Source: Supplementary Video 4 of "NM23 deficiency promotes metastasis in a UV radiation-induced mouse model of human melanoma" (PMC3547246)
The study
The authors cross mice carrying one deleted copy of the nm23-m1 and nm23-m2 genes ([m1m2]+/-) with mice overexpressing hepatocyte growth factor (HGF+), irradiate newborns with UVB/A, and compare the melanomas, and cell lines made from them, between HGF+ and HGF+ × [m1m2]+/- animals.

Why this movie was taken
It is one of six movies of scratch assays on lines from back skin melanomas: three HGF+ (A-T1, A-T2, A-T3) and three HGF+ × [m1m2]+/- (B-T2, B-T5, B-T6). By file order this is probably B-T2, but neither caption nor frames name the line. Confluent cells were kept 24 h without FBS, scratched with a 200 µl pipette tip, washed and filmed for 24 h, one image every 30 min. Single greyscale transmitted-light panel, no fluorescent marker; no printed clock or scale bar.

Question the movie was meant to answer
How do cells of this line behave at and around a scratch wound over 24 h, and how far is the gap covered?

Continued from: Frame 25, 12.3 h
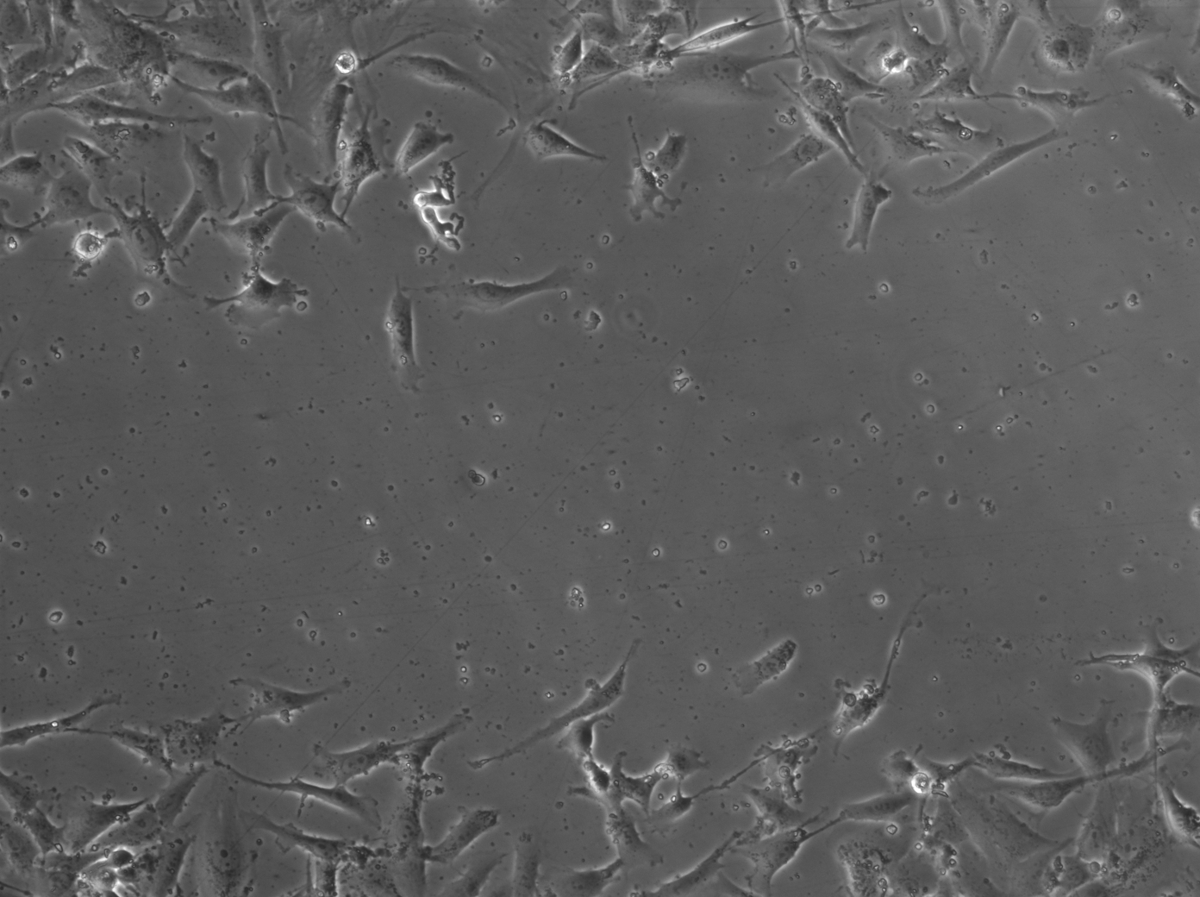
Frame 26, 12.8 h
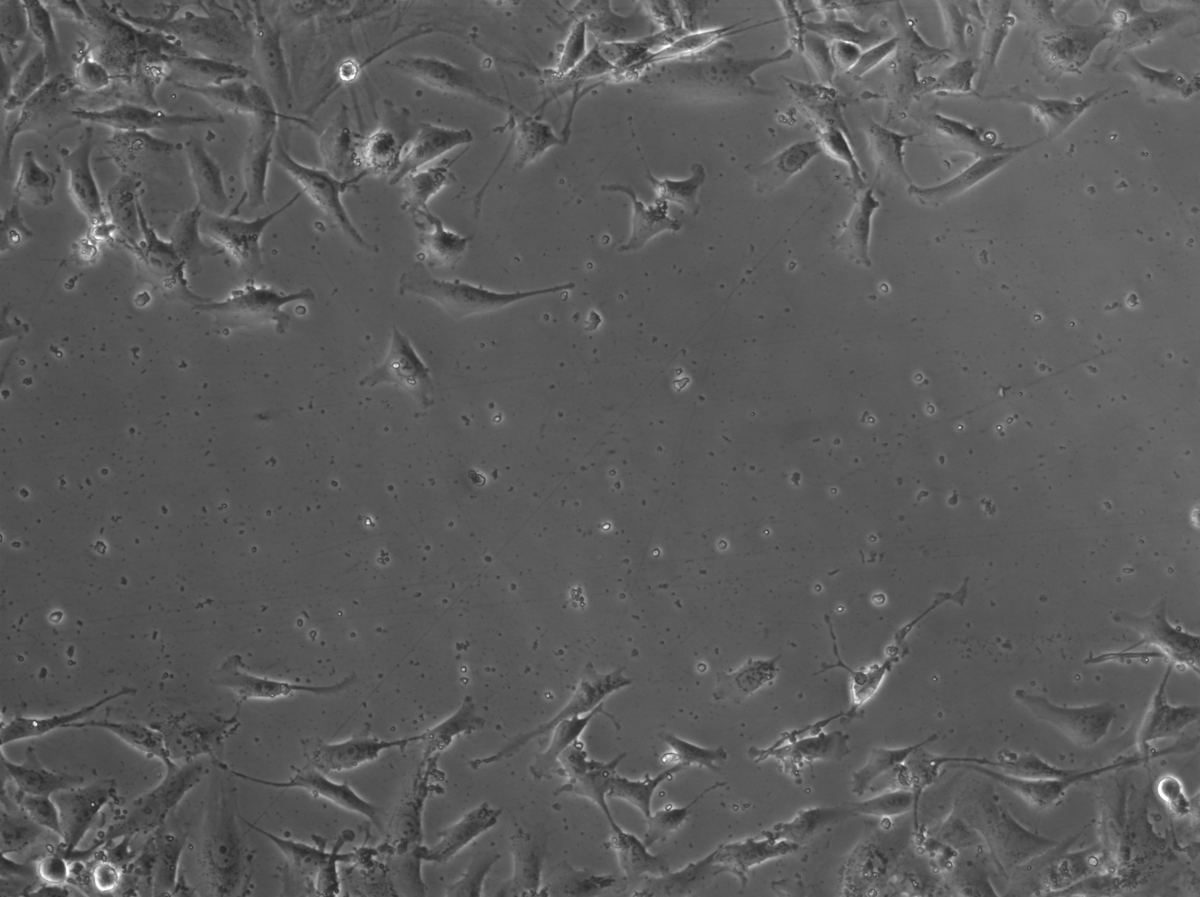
The ambiguous cell at the edge of the dense cluster has completed a division. Its lobed, refractile body has become two darker, flattened cells lying one ahead of the other, so death, which I left open, now looks unlikely there. Rapid respreading again points to reuse of existing integrins and actin. A neighbour in the cluster has newly rounded, probably for mitosis, while a refractile cell farther along is now an irregular, beaded body whose fate is unclear.

The former leader's daughters have lost their connecting strand, through abscission or release of a retraction fibre. The front one keeps a lamella toward the gap but stretches along the wound; its sister extends a process back toward the cluster.

The loner farthest ahead advances most, changing from a spindle to a polygon with a new side lamella, so its polarity is being reset. Across the wound, the forked-process cell reaches farther and branches while its body contracts. The isolated cell beside it shrinks back slightly. The wound centre stays empty.

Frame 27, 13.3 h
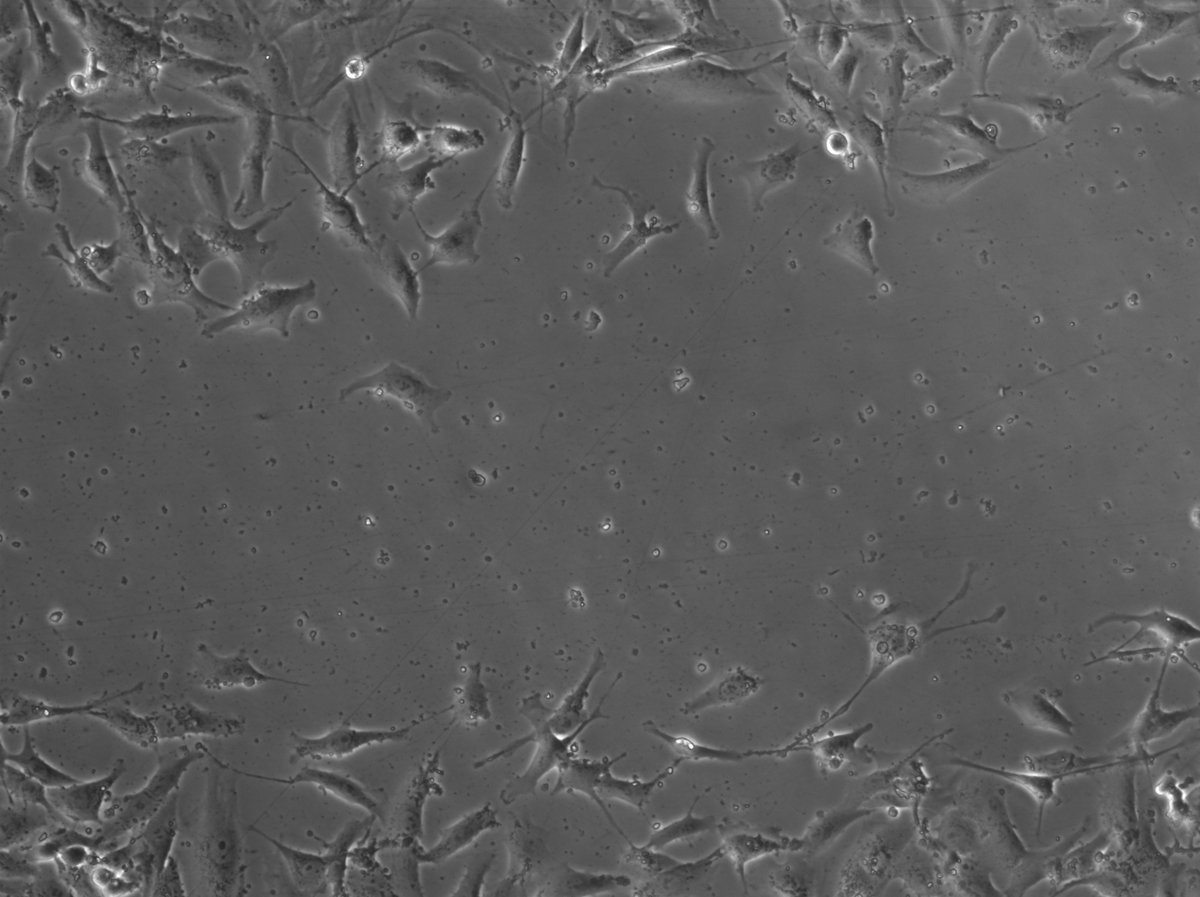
The contraction of the forked-process cell now looks like a step in migration. Its bunched, refractile body has moved toward the gap along its forked process and flattened, trailing a long, thin tail. The process probably anchored first, then myosin hauled the cell body forward while rear adhesions lagged. The isolated cell beside it shifts away and elongates.

Ahead of the dense cluster, progress is less persistent. The farthest loner spreads mostly along the wound, its span growing by about half while its nucleus edges only slightly inward. The spindle that lay parallel to the edge is gone from its position. It probably moved back among cells near the margin, though 30-min sampling leaves its identity uncertain. Farther along, two touching cells separate, one becoming a spindle pointing into the gap.

The cluster's beaded body gives way to a flattened spindle beside a smaller cell, so division is likelier than death. Another cell on that margin newly rounds, so cycling continues. The wound centre stays empty.

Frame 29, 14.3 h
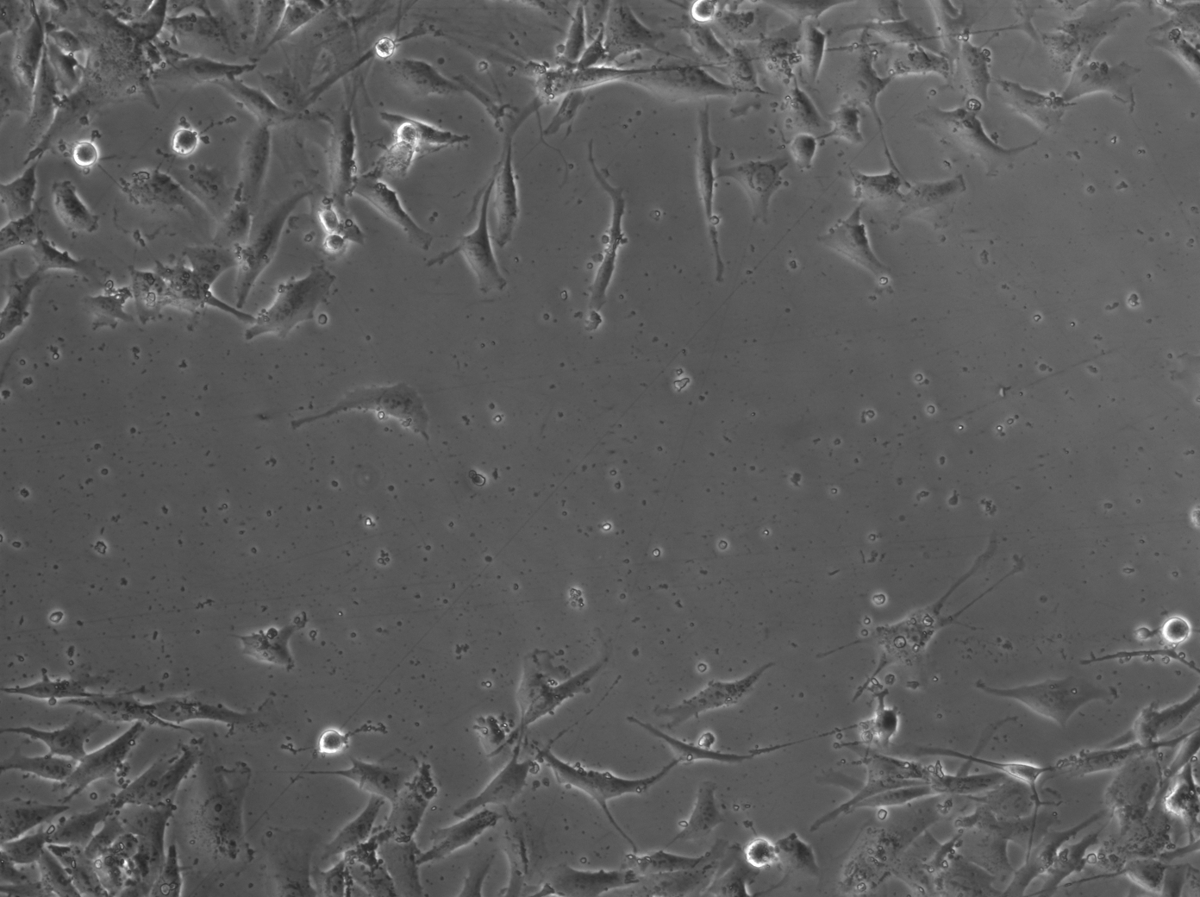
Mitosis picks up again on both margins, while the area covered by cells barely grows over this hour. In the dense cluster, an elongated cell at the edge becomes a smooth sphere by 13.8 h and a touching pair by 14.3 h. The round cell farther along that margin splits by 13.8 h, and small, darker, flattened cells replace the pair by 14.3 h. Two more cluster cells have newly rounded, as have at least three across the wound. One on each side keeps beaded strands, probably retraction fibres anchoring it for respreading. Rounded cells neither spread nor crawl, which may contribute to the pause.

The forked-process cell finishes its step: its long rear tail is gone by 13.8 h, presumably through adhesion release and myosin-driven retraction, while its forward processes extend slightly.

Elsewhere, two separate cells stretch into spindles pointing into the gap, but a spindle at the cluster's edge withdraws. The farthest loner lengthens a process along the wound, and its body has not yet followed. The wound centre stays empty.

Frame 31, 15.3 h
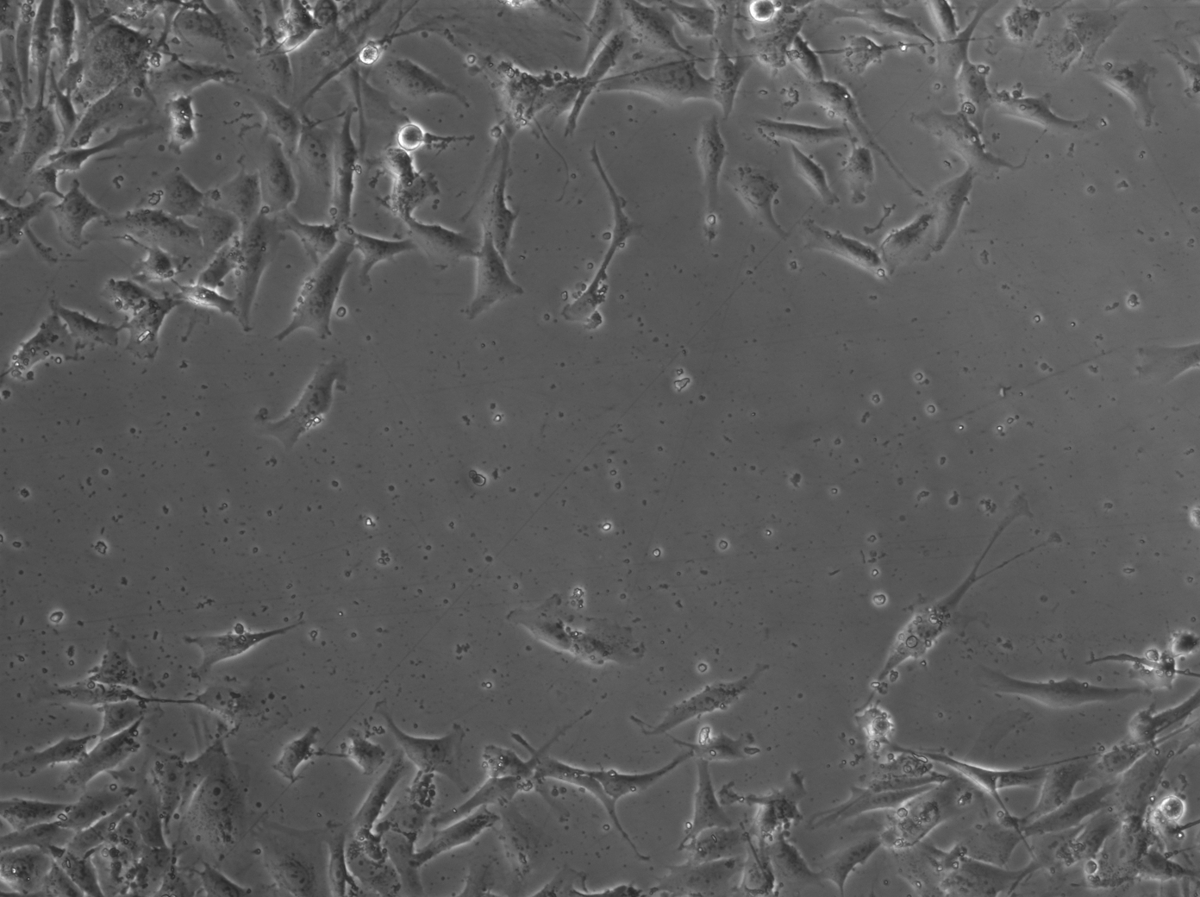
The mitoses caught at 14.3 h have now finished, giving both margins a new set of motile daughters. Across the wound from the dense cluster, one sphere splits by 14.8 h into two flattened cells that crawl apart by 15.3 h, still joined by a thin strand, probably a midbody bridge or retraction fibre. In the cluster, the earlier pair respreads unevenly: one sister is still round at 14.8 h beside its flattened twin. A nearby sphere comes and goes within an hour, probably also dividing.

Migration advances too. Across the wound, a broad flat cell and a spindle lying over it leave their margin together, overlapping so closely that they look like one body. The forked-process cell extends its front and draws its body into line. The farthest loner's body follows the process it had lengthened along the wound, then the cell turns to lie across the wound. A flat cell also enters mid-gap from outside the field, so the centre is no longer wholly empty.

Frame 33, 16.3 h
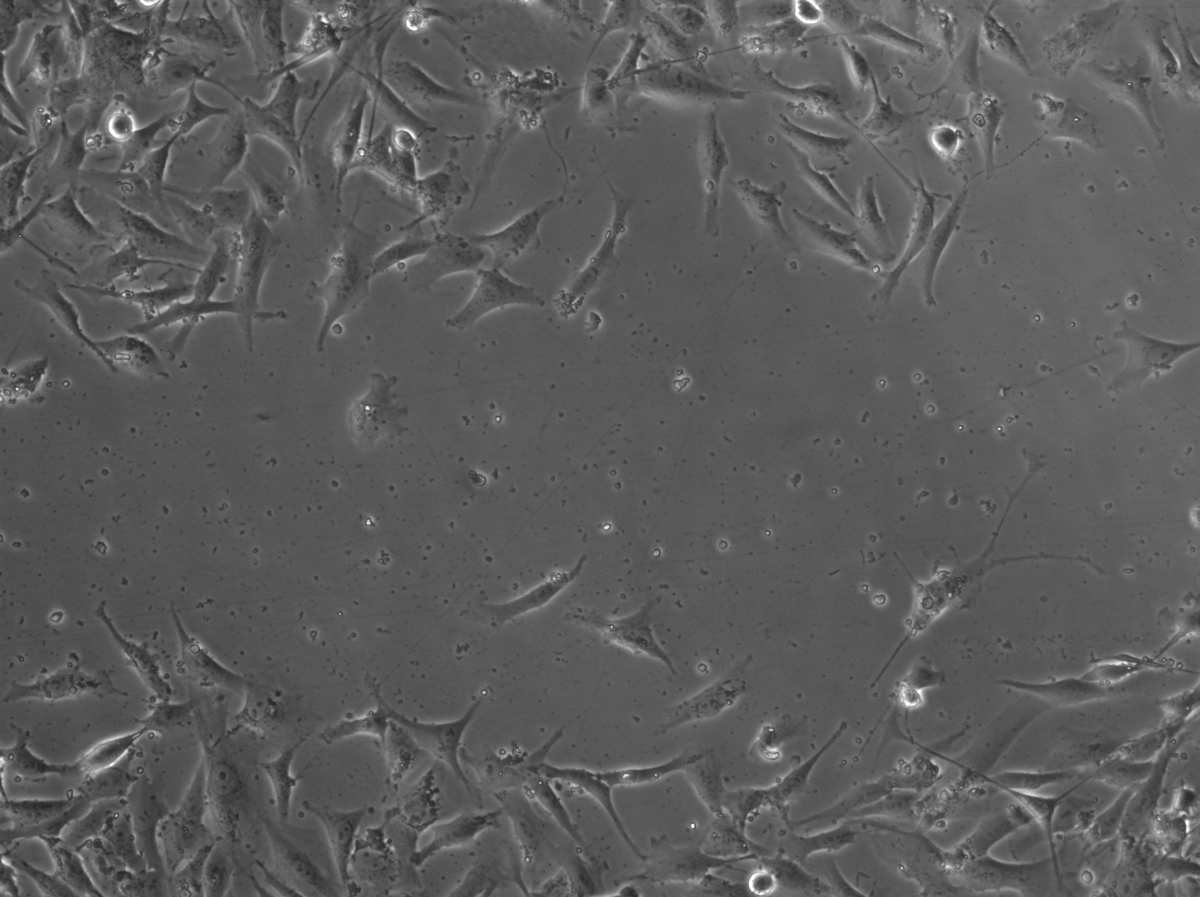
Advance at the front is now by cells acting singly, while division replenishes the margins behind them. The forked-process cell spreads its two front processes apart and lengthens both, its body moving up behind a thin new tail, which suggests competing adhesive fronts that still leave a net forward pull.

Ahead of the dense cluster, the farthest loner reverses polarity instead. It spreads a broad lamella on its former rear side by 15.8 h, and by 16.3 h has crawled along the wound as a very flat cell, carrying two refractile particles on its body as it goes. The cell entering mid-gap comes farther in and spreads into a polygon.

Across the wound, the two overlapping cells come apart by 15.8 h and are both spindle-like by 16.3 h. One now bears a clump of fragments that had lain on the substrate just ahead of the pair, so it has picked them up in passing.

A cluster sphere splits by 15.8 h, and new spheres appear on both margins. About a third of the original distance between the margins is still free of cells.

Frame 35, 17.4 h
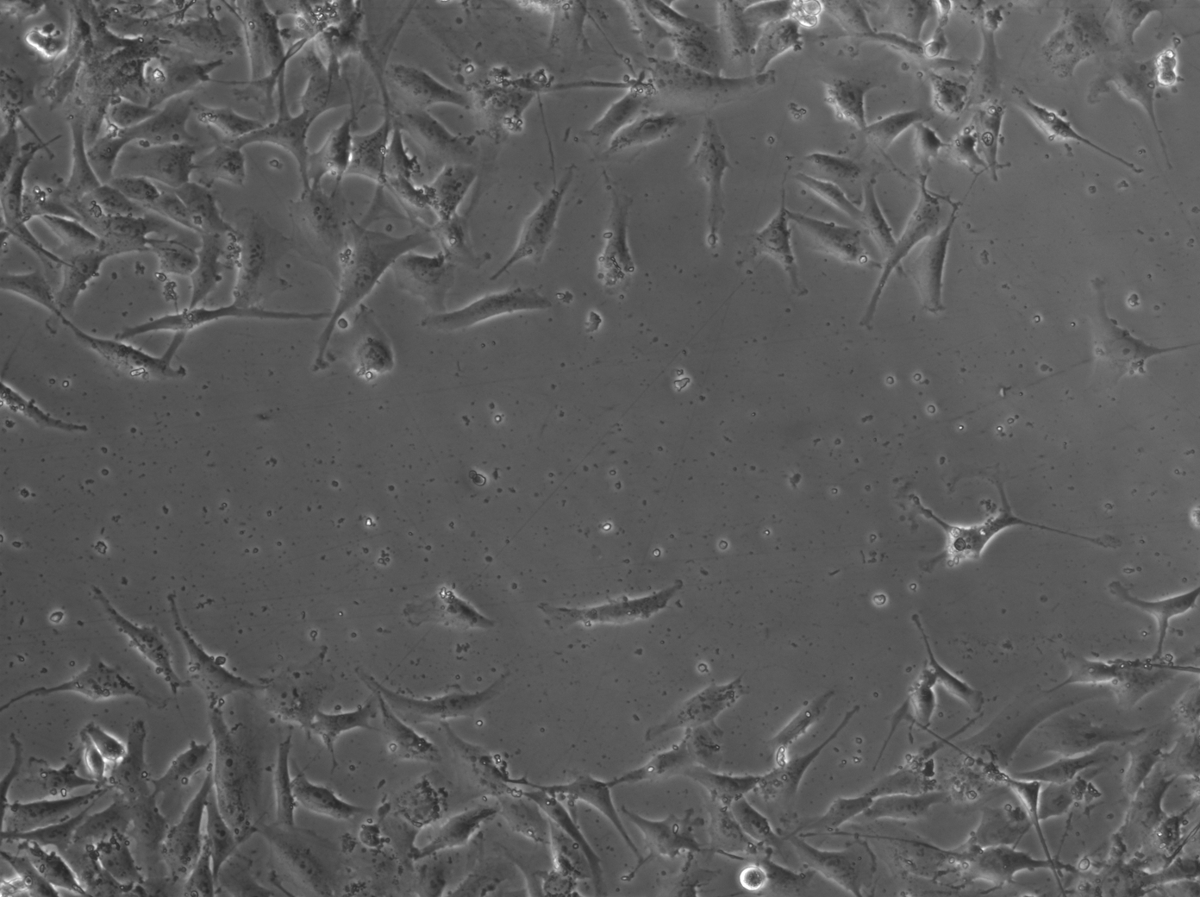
The leading cells keep remodelling their polarity rather than pressing straight across, while mitosis goes on behind them. The forked-process cell lets go of its tail by 16.9 h and bunches its body, then moves it modestly into the gap by 17.4 h. One front process thins and withdraws as a new one grows to the side. Probably rear adhesions released and myosin pulled the body forward, while competing fronts were rebalanced.

The farthest loner loses ground. It contracts from a very flat cell into a compact body and returns toward the dense cluster, so empty substrate alone does not hold its direction. Across the wound, the two spindle-like cells separate, one crawling along the gap and the other turning parallel to it.

Near that margin's sparse end, a refractile spindle becomes a sphere by 16.9 h and a flattening pair by 17.4 h. Another sphere there stays round throughout, in prolonged mitosis or loosely attached. Nearly a third of the original distance between the margins stays free of cells.

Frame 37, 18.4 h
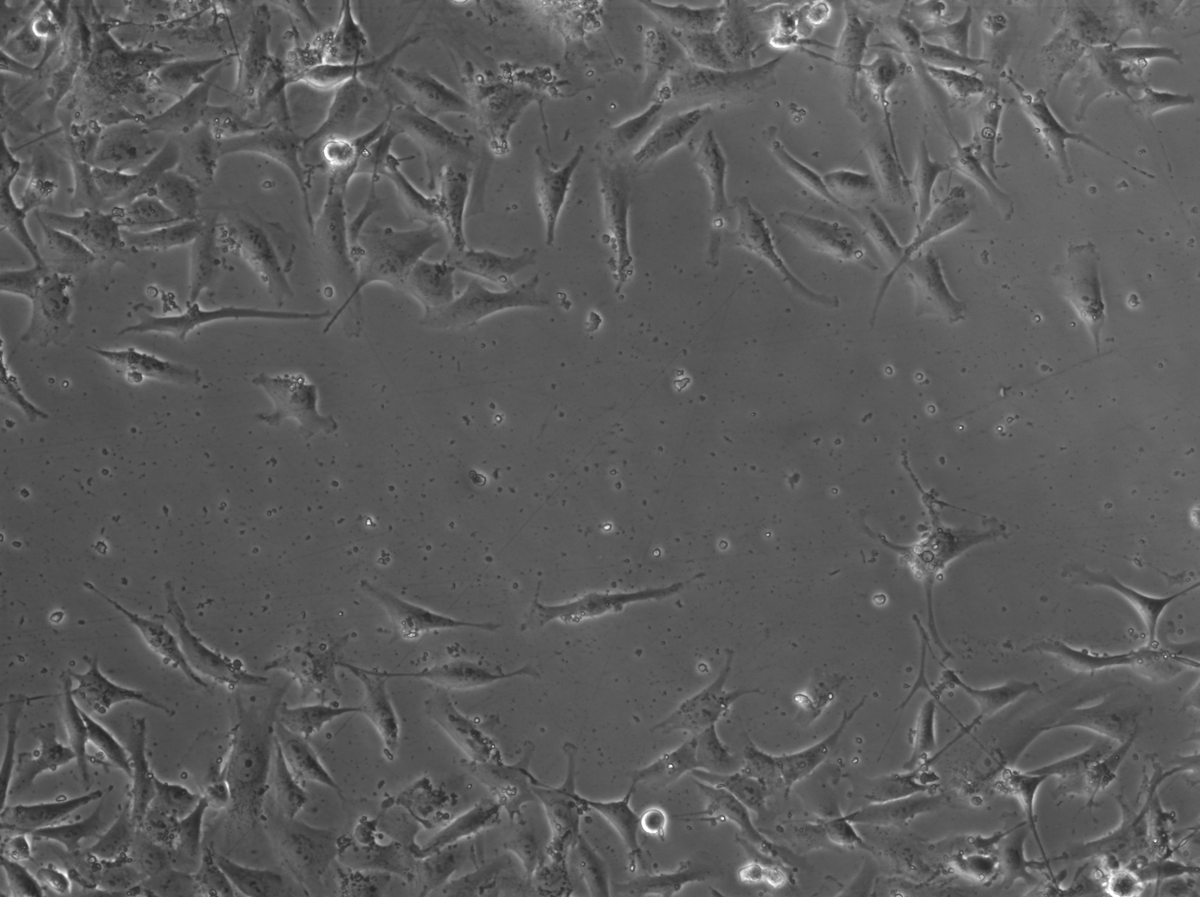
The cells at the front are reorienting, and the distance between the margins does not shrink over this hour. The farthest loner reverses its retreat: it sends a lamella away from the dense cluster by 17.9 h, then its body follows, and by 18.4 h it is a broad fan back in the gap, so its loss of ground was temporary. The forked-process cell stretches its long side process thin at 17.9 h, then withdraws it, spreading a short lamella and a rearward process that reaches its margin neighbours. Probably competing adhesions leave it with no dominant front, and its body advances no farther.

The cell that entered mid-gap narrows and crawls toward the cluster's margin, trailing a thin tail. Across the wound, the sphere that had stayed round becomes a touching pair, favouring prolonged mitosis over loose attachment. The earlier flattening pair is now two spindles, and new spheres appear on both margins. One edge cell shrinks to a small refractile body with only a thin skirt of lamella, perhaps rounding or damaged. About a third of the original width remains free of cells.

